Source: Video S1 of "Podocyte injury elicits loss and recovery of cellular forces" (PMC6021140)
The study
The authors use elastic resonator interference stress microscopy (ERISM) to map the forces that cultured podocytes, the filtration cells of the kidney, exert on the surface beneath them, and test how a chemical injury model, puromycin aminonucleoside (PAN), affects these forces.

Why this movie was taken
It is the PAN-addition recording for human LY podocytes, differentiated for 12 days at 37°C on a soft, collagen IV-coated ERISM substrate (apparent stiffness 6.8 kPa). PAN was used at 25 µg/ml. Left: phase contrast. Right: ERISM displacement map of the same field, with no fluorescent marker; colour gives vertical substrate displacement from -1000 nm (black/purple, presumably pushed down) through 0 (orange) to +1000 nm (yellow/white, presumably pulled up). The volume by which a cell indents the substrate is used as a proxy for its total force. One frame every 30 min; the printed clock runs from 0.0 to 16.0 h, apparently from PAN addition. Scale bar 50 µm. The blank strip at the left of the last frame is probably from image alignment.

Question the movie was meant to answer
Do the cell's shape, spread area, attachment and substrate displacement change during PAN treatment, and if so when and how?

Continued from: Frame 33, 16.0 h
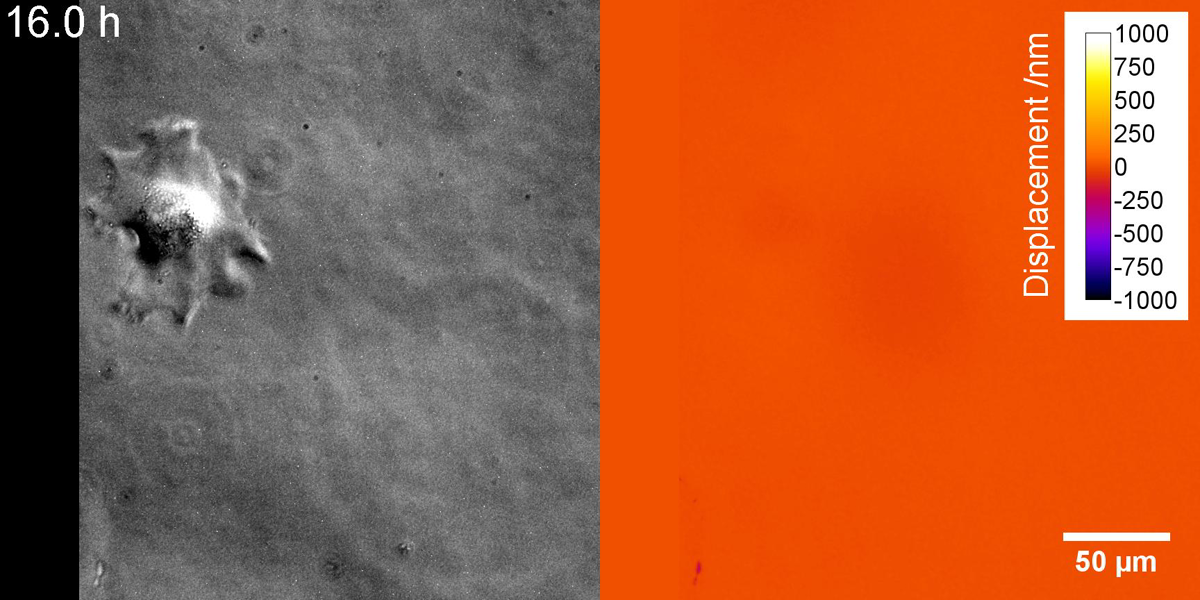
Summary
Podocytes grip matrix through integrin adhesions and pull on them with actomyosin. A strongly contracting cell lifts the gel at its edge and presses it down beneath its body. At 0.0 h this podocyte, about 55 by 65 µm, indented the gel by up to about 900 nm. Its force then fluctuated: it contracted at 0.5 h, lost about 40% of its indentation volume at 1.0 h, recovered by 1.5 h, dipped at 3.0 h and recovered by 4.0 h, while it crept across the collagen. Force peaked at 5.0 h, with at least 1.7 times the starting volume. The cell spread a scalloped lamella by 6.0 h, then lost the lifted rim and nearly 80% of the indentation volume by 7.5 h. By 8.5 h it was a long spindle over a smooth pit about 110 nm deep that stayed put when the cell left, so much of that pit was probably residual gel deformation. From 9.0 to 16.0 h the cell repolarised, migrated, and alternated between branched and sheet-like forms; from 10.5 h only a faint dip of about 20 nm or less travelled with it. Actin protrusion and adhesion therefore outlasted strong traction, probably because myosin tension was low or adhesions transmitted force poorly.

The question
Partly answered. In this cell, force collapses mainly between 6.0 and 7.5 h and does not recover by 16.0 h. Earlier drops (1.0 and 3.0 h) reversed. The cell never detaches. Shape changes from compact (0.0, 3.0 h) to spindle (8.5 h), then to changing lobed and star-like forms (12.5, 16.0 h), with overall extent reaching about 85 by 100 µm. Much of the force loss precedes the major shape change: at 7.0 h the lamella was still broad. The movie alone cannot show that PAN caused this, since it has one cell, no vehicle control and no pre-treatment frames. The paper's companion recordings support PAN: after washout an LY podocyte, probably this one, regains a pit about 500 nm deep with lifted edges by 12 h, and mouse podocytes in PAN lose most of their indentation between about 3 and 9 h. Neither is a vehicle control. Clipped early depths and residual deformation also limit exact force values.

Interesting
1. Force fell and recovered twice, then climbed to its maximum, before the lasting collapse. Cycles of adhesion slip and reinforcement could explain this, or handling could explain the first. The fluctuations and the 5 h peak are clear; their cause is not. Vehicle controls, pre-addition recording and live paxillin and myosin light chain reporters would test it.

2. Protrusion and migration continued for about 8 h with little measurable traction. Low myosin activity on short-lived adhesions could produce this and the repeated branching. In other work, human podocytes given a similar PAN dose for 48 h had less active RhoA, fewer central actin bundles and smaller focal adhesions, yet migrated faster (PMC3572151). The uncoupling is convincing in this cell; the mechanism, and whether RhoA falls within 6–8 h, is a guess. Phospho-myosin and vinculin staining at 5 and 9 h, a ROCK inhibitor comparison and RhoA activation would help.

3. A shallow pit remained where the cell had pulled earlier, fading from about 115 nm at 8.0 h to about 30 nm at 16.0 h. Gel creep or local damage, perhaps with matrix remodelling, could leave such a mechanical memory and make indentation volume overestimate late force. Persistence is certain; its origin is not. Detaching cells after several hours of pulling, with and without PAN, and probing stiffness and collagen IV at the site would test this.

